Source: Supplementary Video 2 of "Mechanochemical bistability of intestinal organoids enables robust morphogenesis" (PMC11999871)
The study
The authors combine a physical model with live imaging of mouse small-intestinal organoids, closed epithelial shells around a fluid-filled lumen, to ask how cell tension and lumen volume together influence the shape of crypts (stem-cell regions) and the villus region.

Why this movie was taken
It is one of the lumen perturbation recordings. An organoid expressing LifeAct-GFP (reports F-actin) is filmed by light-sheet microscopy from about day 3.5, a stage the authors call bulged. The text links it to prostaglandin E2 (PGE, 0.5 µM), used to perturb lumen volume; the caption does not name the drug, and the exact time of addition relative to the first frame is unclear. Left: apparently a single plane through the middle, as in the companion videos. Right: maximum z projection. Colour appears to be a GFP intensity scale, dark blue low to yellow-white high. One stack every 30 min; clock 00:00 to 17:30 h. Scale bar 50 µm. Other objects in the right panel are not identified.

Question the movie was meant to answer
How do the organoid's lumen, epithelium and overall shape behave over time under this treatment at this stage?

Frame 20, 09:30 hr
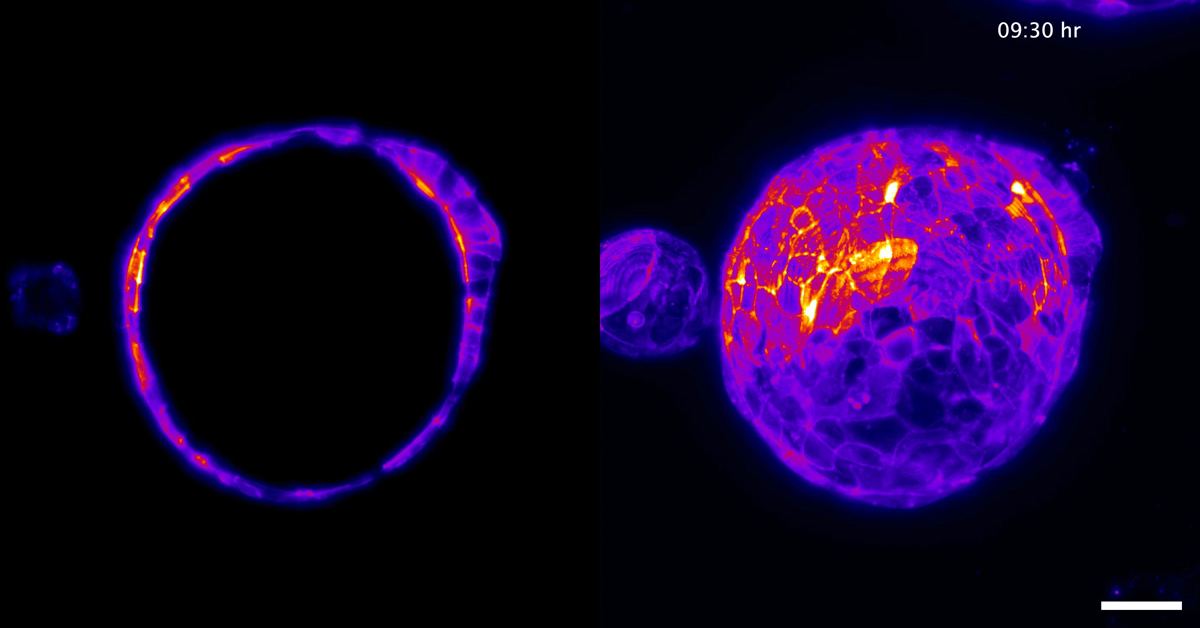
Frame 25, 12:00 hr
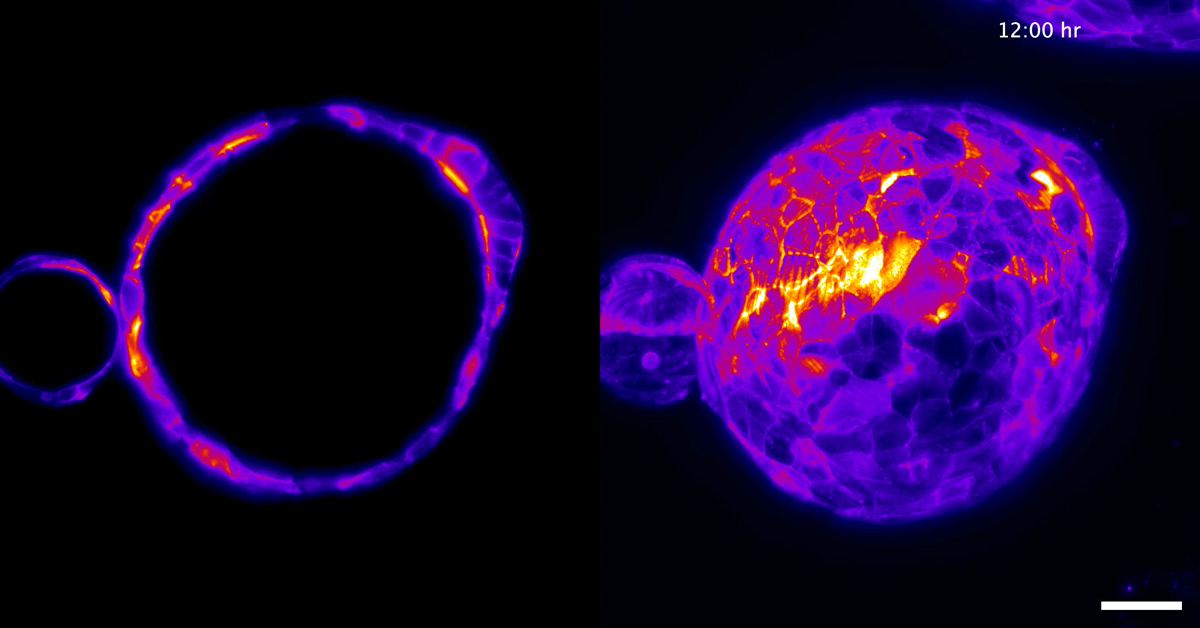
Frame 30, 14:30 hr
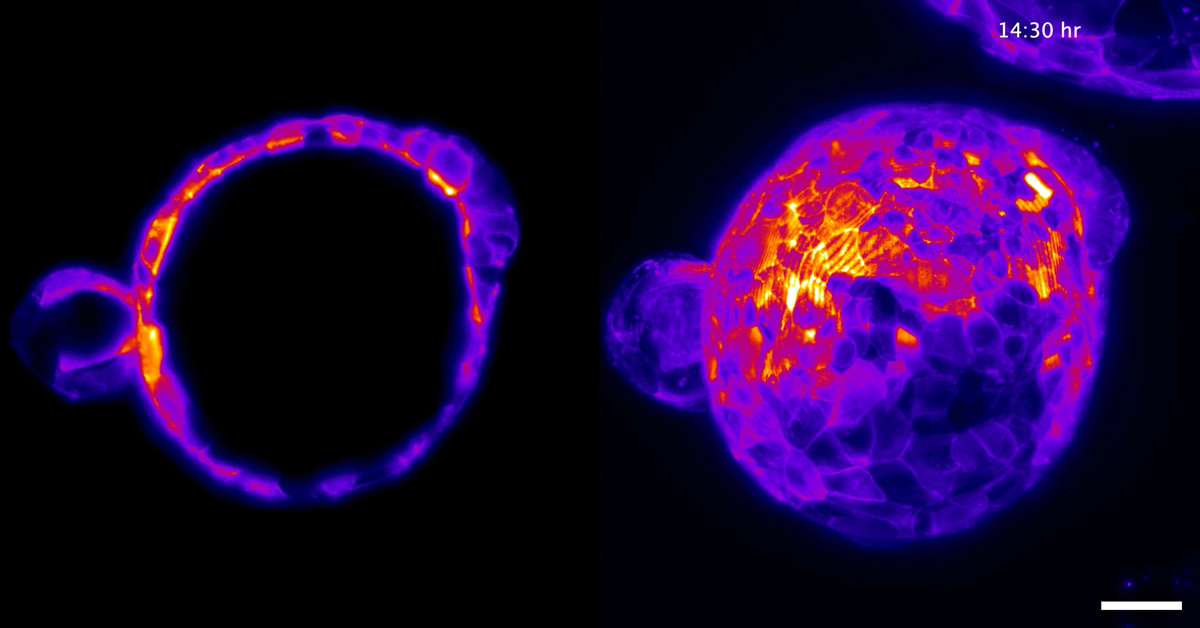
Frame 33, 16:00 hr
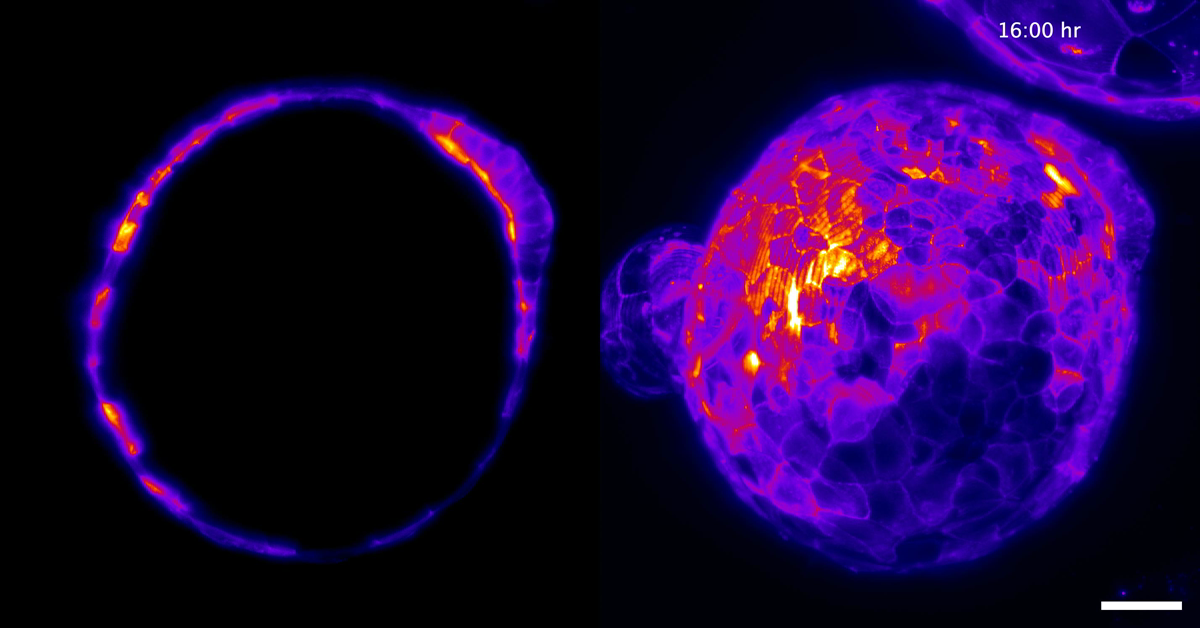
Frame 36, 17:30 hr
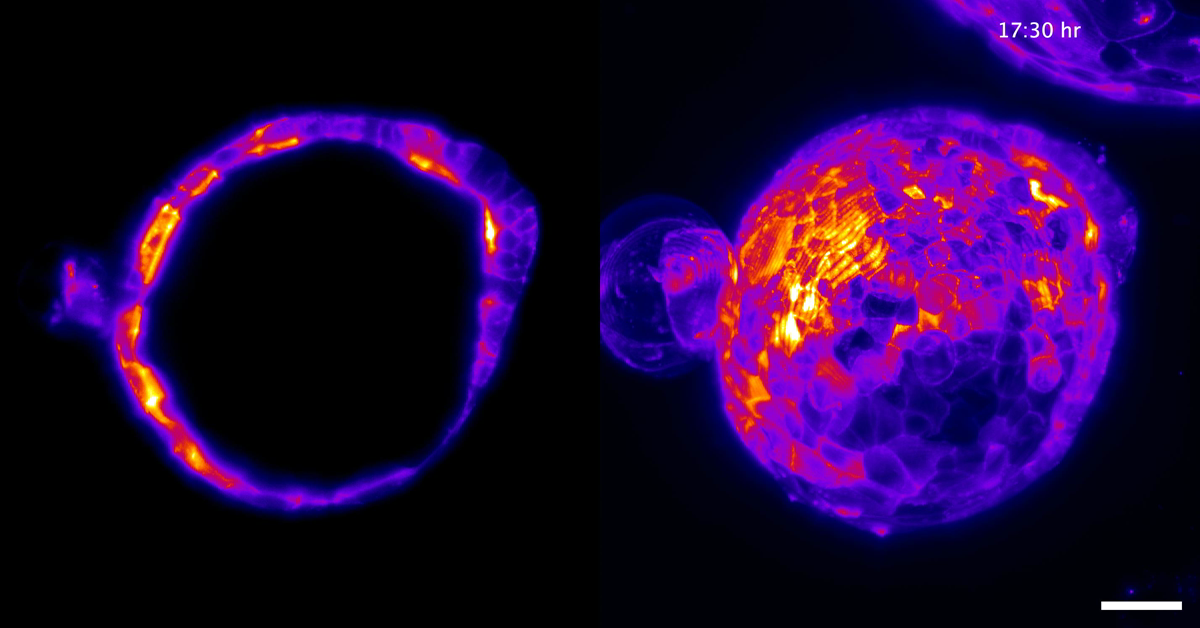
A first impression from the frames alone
Giant, actin-poor cells coexist with compact, actin-rich cells in one inflated shell. Seen: late in inflation the dim sector holds very broad cells with faint outlines and a wall only a few micrometres thick, while the thick patch stays columnar and the bright flank keeps smaller cell outlines. Established: in cultured epithelial domes, some cells can stretch enormously at nearly constant tension while others barely stretch (active superelasticity), linked to cortical dilution. Inference: these cells may use the same mechanism, letting part of the shell take up most of the lumen gain while crypt-like cells are spared. The movie does not measure tension.

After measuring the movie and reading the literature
Uneven cell spreading in an inflated gut organoid
In one mouse gut organoid swollen with fluid, part of the wall stayed thin and poor in actin while most of the rest grew brighter, and broad cells lie in the dim face, but the size difference was already there early on and its cause is untested.

What this movie cannot settle comes first. Tension was not measured, no cell was followed through time, the cells before inflation are not resolved, and automatic outlines failed, so no two-population test was possible. The one test that could be tried by hand, whether the size gap widens with volume, did not support superelasticity.

What is seen comes from one organoid. In the single plane its inner radius grows from 37 to 127 µm. At frame 35 the lower-right wall is about 6 µm wide and very dim, while the left flank is 11-14 µm wide and about seven to ten times brighter. A thick columnar patch remains at upper right. From frame 5 to 35, peak actin signal fell in 1 of 12 sectors and rose in 11. So most of the shell brightened while one part did not.

Several measurements cut against a simple stretching story. The dim sector measured 4.4 µm at frame 5, so it was not seen to thin; other sectors widened. When the shell shrank at frame 36, the dim side rose most in signal, but its thinnest sector did not thicken. In two earlier shrinkages it also rose, yet other sectors rose more. The top sector dimmed as much between frames 9 and 35.

Hand-outlined cells were larger on the dim face in 2 of 3 frames: ratios 2.5, 1.3 and 2.0 at frames 5, 26 and 35, from 6-11 cells per group. Ranges overlap, and some bright striped cells are broad. I chose the cells unblinded.

Optics were checked too. The projection overlays two walls and carries stripes. A horizontal step shared with the neighbouring organoid looked convincing by eye, but the rows agreed in only 3 of 28 frames, so I do not count it.

Another PGE movie, showing myosin rather than actin, has 2 broad regions beside 6 small outlined cells. The other two movies could not test this: 1 of 3.

The source paper already plots crypt cells being spared relative to villus cells (Extended Data Fig. 9). Differences among the remaining cells are not analysed in what I read, though Fig. 2 and some other figures were not opened. Pressurised domes are the nearest known system.

The best account is ordinary uneven spreading of a mixed shell, with cause untested. Raw stacks with a membrane marker, tracked from before inflation through a collapse, would decide.

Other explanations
1. Size or reporter difference already present, about 15%. For: ratio 2.5 at frame 5, a weaker sector at frame 5, hints of a broad dim cell at frame 1. Against: contrast grew about fourfold by frame 35. Frame 5 follows the first inflation, so the true starting state is unknown.

2. Mainly optics or projection, about 12%. For: two overlaid walls, stripes, halves that differ by eye. Against: the single plane shows it, the lower-left wall at similar rows stays bright, and step rows match the neighbour in only 3 of 28 frames.

3. Active superelasticity, about 8%. For: broad, dim, thin cells. Against: size ratios 2.5, 1.3, 2.0 do not widen; ranges overlap; no thinning seen. Tension, the defining test, was not measured.

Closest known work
Nearest opened: PMC11999871 (source; passages and six figures). Same organoid type and drug; crypt cells deform less than villus cells. Left as new: only differences among cells outside the crypt patch, seen in 1 organoid with a suggestion in Video 4.

PMC10329037 (opened in passages): pressurised domes; scattered stress rising weakly with areal strain, called active superelasticity. Differs: stress measured, no organoid.

PMC13558057 (opened in passages): stretched MDCK domes at 200-300% areal strain, keratin bundling starting in scattered cells. Differs: keratin, domes.

PMC6520229 (Latorre 2018; not opened, id from the list): from established knowledge, very stretched beside less stretched cells with cortical dilution; a lead, not a test.

PMC11525174 and PMC12164025 (not opened; abstract openings only): monolayer rupture; commentary on this model.

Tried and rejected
Watershed cell areas and area-intensity correlation: over-split by stripes, discarded. First midplane segmentation: lost open shells, once picked the neighbour; replaced. Wall width versus actin over 12 sectors: rank correlation about zero or negative in most earlier frames, 0.33-0.50 in frames 33-36; not relied on. Automatic areas in Video 4 merged giant cells. My first report leaned on a horizontal step shared with the neighbour; the rows agree in only 3 of 28 frames, so I withdraw that as evidence. Sizes diverging with volume: not supported.

